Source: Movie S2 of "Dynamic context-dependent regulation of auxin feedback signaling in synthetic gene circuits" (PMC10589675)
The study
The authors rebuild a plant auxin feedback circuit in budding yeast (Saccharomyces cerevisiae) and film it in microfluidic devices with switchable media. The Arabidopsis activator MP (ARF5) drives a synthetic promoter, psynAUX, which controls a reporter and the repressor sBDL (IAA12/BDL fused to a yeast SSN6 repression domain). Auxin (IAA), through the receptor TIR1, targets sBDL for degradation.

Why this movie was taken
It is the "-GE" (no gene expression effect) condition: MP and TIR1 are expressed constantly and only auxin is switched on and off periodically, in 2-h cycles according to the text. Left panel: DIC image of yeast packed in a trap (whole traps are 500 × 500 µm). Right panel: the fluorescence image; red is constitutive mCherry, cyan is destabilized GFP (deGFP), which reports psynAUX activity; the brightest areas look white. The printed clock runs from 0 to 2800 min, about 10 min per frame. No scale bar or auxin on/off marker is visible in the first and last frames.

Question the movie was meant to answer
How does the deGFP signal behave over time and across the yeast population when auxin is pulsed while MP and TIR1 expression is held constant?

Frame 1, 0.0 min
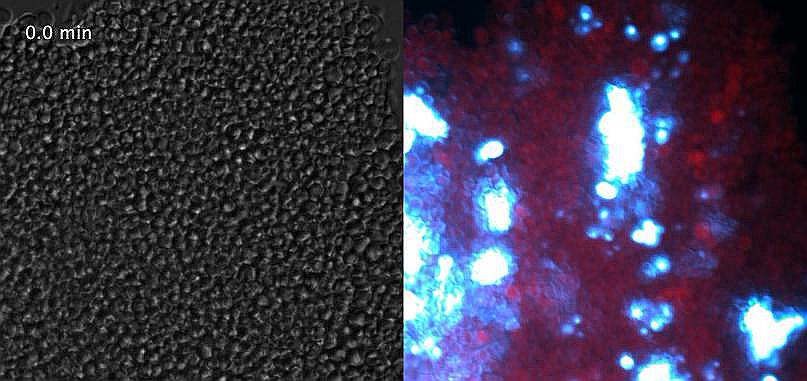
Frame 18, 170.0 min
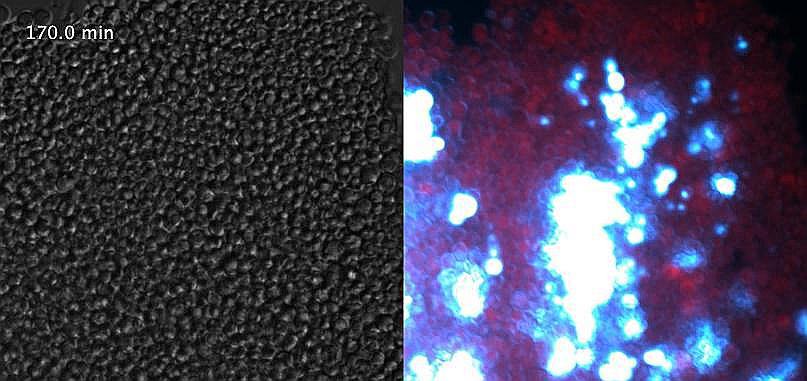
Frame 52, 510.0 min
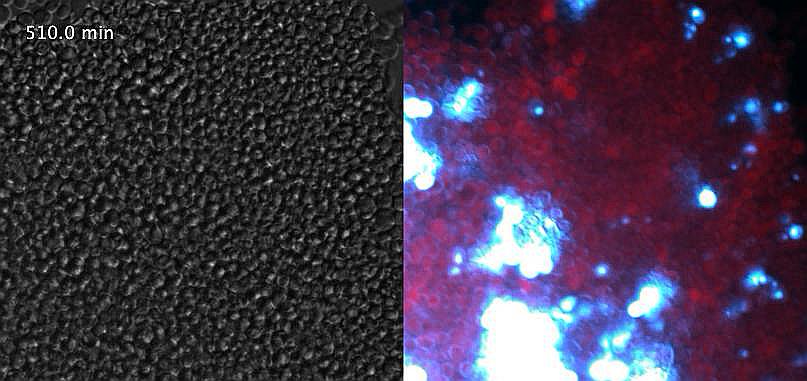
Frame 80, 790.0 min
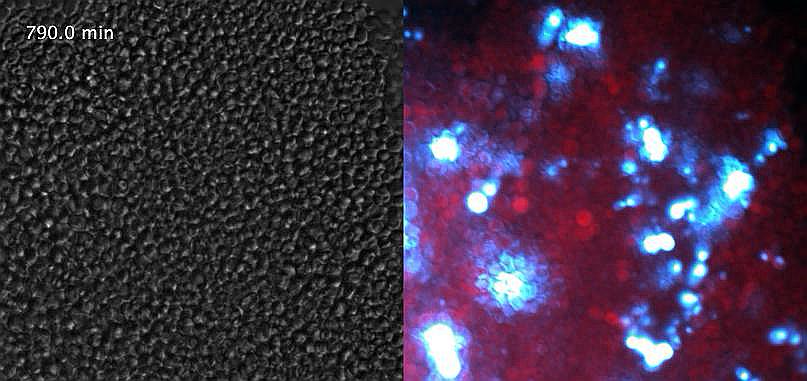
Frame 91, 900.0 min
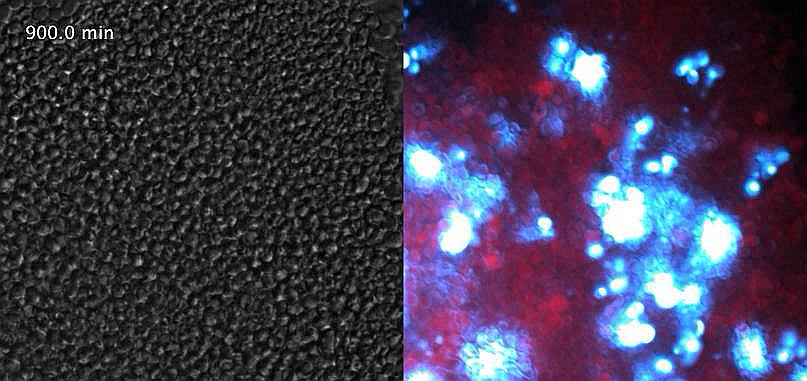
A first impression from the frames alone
Trap-wide psynAUX waves are several times slower than the 2-h auxin cycle. Seen (tracking in the notes): unsaturated cells gain deGFP together at about 0-230, 370-500, 660-900, 1010-1320, 1420-1650, 1860-2160 and 2380-2700 min, with pauses or falls between. mCherry does not follow, and no 2-h swing stands out. Established: auxin acts on sBDL through TIR1, and a negative loop through sBDL can in principle oscillate or lag. Inference: MP and TIR1 are constant here, so a slow collective rhythm was not expected from fast pulses. It could be slow feedback entrained below the forcing frequency, a slower change in medium or temperature, or a population metabolic rhythm.

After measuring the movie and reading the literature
Slow yeast glow waves, already in the paper
In this one trap, yeast carrying a plant-hormone circuit tend to brighten and pause together roughly every 5 to 10 hours although the hormone is stated to be pulsed every 2 hours; the waves are real, but the paper itself reports and plots them.

What could not be tested comes first. Neither paper nor movies include a microfluidic trap without auxin, with constant auxin or without sBDL, and there is no delivery log for these runs, so the cause of the waves is open. A test for fixed phase to the pulses was possible and mostly failed: 1 of 15 reached p about 0.01.

The waves themselves are real, and they are a headline result of the paper. Cells in this trap are pushed steadily downward, so a fixed-field average confuses brightening with clones drifting through. Following the flow, unsaturated cells gain reporter in seven bouts, with pauses or small falls at about 295, 595, 965, 1345, 1785 and 2315 min. 7 of 7 of the reader's windows agree. Quadrants share these pauses in 23 of 24 cases against 7.3 by chance. Mean mCherry and tissue expansion do not follow. A 2-h swing of only 0.03 per hour would have been obvious; at most a weak one is present.

Synchrony is weaker than it looks. Glare from saturated clones spreads over dim neighbours. With local contrast, quadrant correlation falls from 0.68 to 0.34, still above all 5000 shifted controls, and many smaller dips appear in each quadrant. Small tracked spots exceed chance only modestly (p=0.012), and the rising fraction moves between about 35 and 60%. This is a population bias, not lockstep.

Among four other movies, two (S1, S3) have slow waves of about 400-420 min, S4 is irregular, and S5, where salicylate also controls MP binding to DNA, beats at about 136 min. The movies share no consistent timing: S3 correlates positively with this one, S1 negatively.

The paper states that both conditions respond once per three auxin cycles, that -GE periods are broader and reach 10-14 h, and that slow bursts are likely due to degradation delays and negative feedback. Fig. 1K plots the rhythm for 26 traps, with mean peaks near 9.3, 15.4, 22.7 and 30.8 h; my tracked crests fall at 9.9, 16.1, 22.4 and 29.8 h, assuming a shared clock origin. Fig. 1I covers the intervals seen here.

Delayed feedback is the best-supported cause (about 55%), inferred, not shown. A free-running rhythm (20%) or uneven delivery, temperature or lamp (17%) remain possible. Intervals of 300 to 630 min are loose for strict counting of three pulses: a fair caution about the paper's wording, but resting on one trap and six intervals, and not a new phenomenon.

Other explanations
1. A free-running delayed-feedback rhythm not timed by the auxin pulses: about 20%. For: drifting intervals, failed phase tests. Against: the 26 traps of Fig. 1K keep a shared average over 25 h, although Fig. 1M shows several poorly coordinated -GE traps.
2. Medium delivery that really varies over 5-10 h (height-driven syringes), temperature or lamp: about 17%. For: no log; S3 correlates with this movie at zero lag (r 0.43, p 0.02-0.03, uncorrected for 10 pairs); mCherry quadrants share a little (0.26). Against: S1 r -0.46, S4 -0.22, S5 0.08; these were probably separate runs, so this excludes a shared clock, not a fault in this run.
3. Population metabolic rhythm: about 5%. Against: no wave in mean mCherry or expansion.
4. Optical (glare, clones drifting through): about 3% as sole cause. It inflates synchrony of raw pixels, but local contrast and spots keep a weaker wave.

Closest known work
PMC10589675 (opened, read): the source and nearest result; same experiment, same slow rhythm, same proposed cause. Differs only in averaging ROIs and traps rather than tracking moving cells. What is left as new: nothing biological; only that within one trap the synchrony is a bias rather than lockstep and phase locking to pulses is not evident.
PMC8242030 (opened, passages read): same laboratory; yeast communities under IAA/SA rhythms stepped from 10 to 2 h oscillate in near-perfect synchrony; no auxin feedback circuit, no slow multiple in the passages read.
PMC5792956 (opened, passages read): models where Aux/IAA negative feedback gives damped oscillations at low auxin influx and none without feedback; no periodic forcing in the passages read.
PMC4753448 (abstract opening only): delays give periodic to chaotic dynamics in one- and two-gene circuits; theory.

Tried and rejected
Whole-field means: mix waves with drifting clones. Pixels over 70 px from saturation: median only 462, not usable. One clock common to all movies: zero-lag correlations inconsistent in sign. 414/136 near 3 as evidence of 3:1 locking: spectra too coarse, another circuit, and phase tests at 136 and 408 min give p 0.08-0.63. Slow rhythm as growth or mCherry change: rejected.

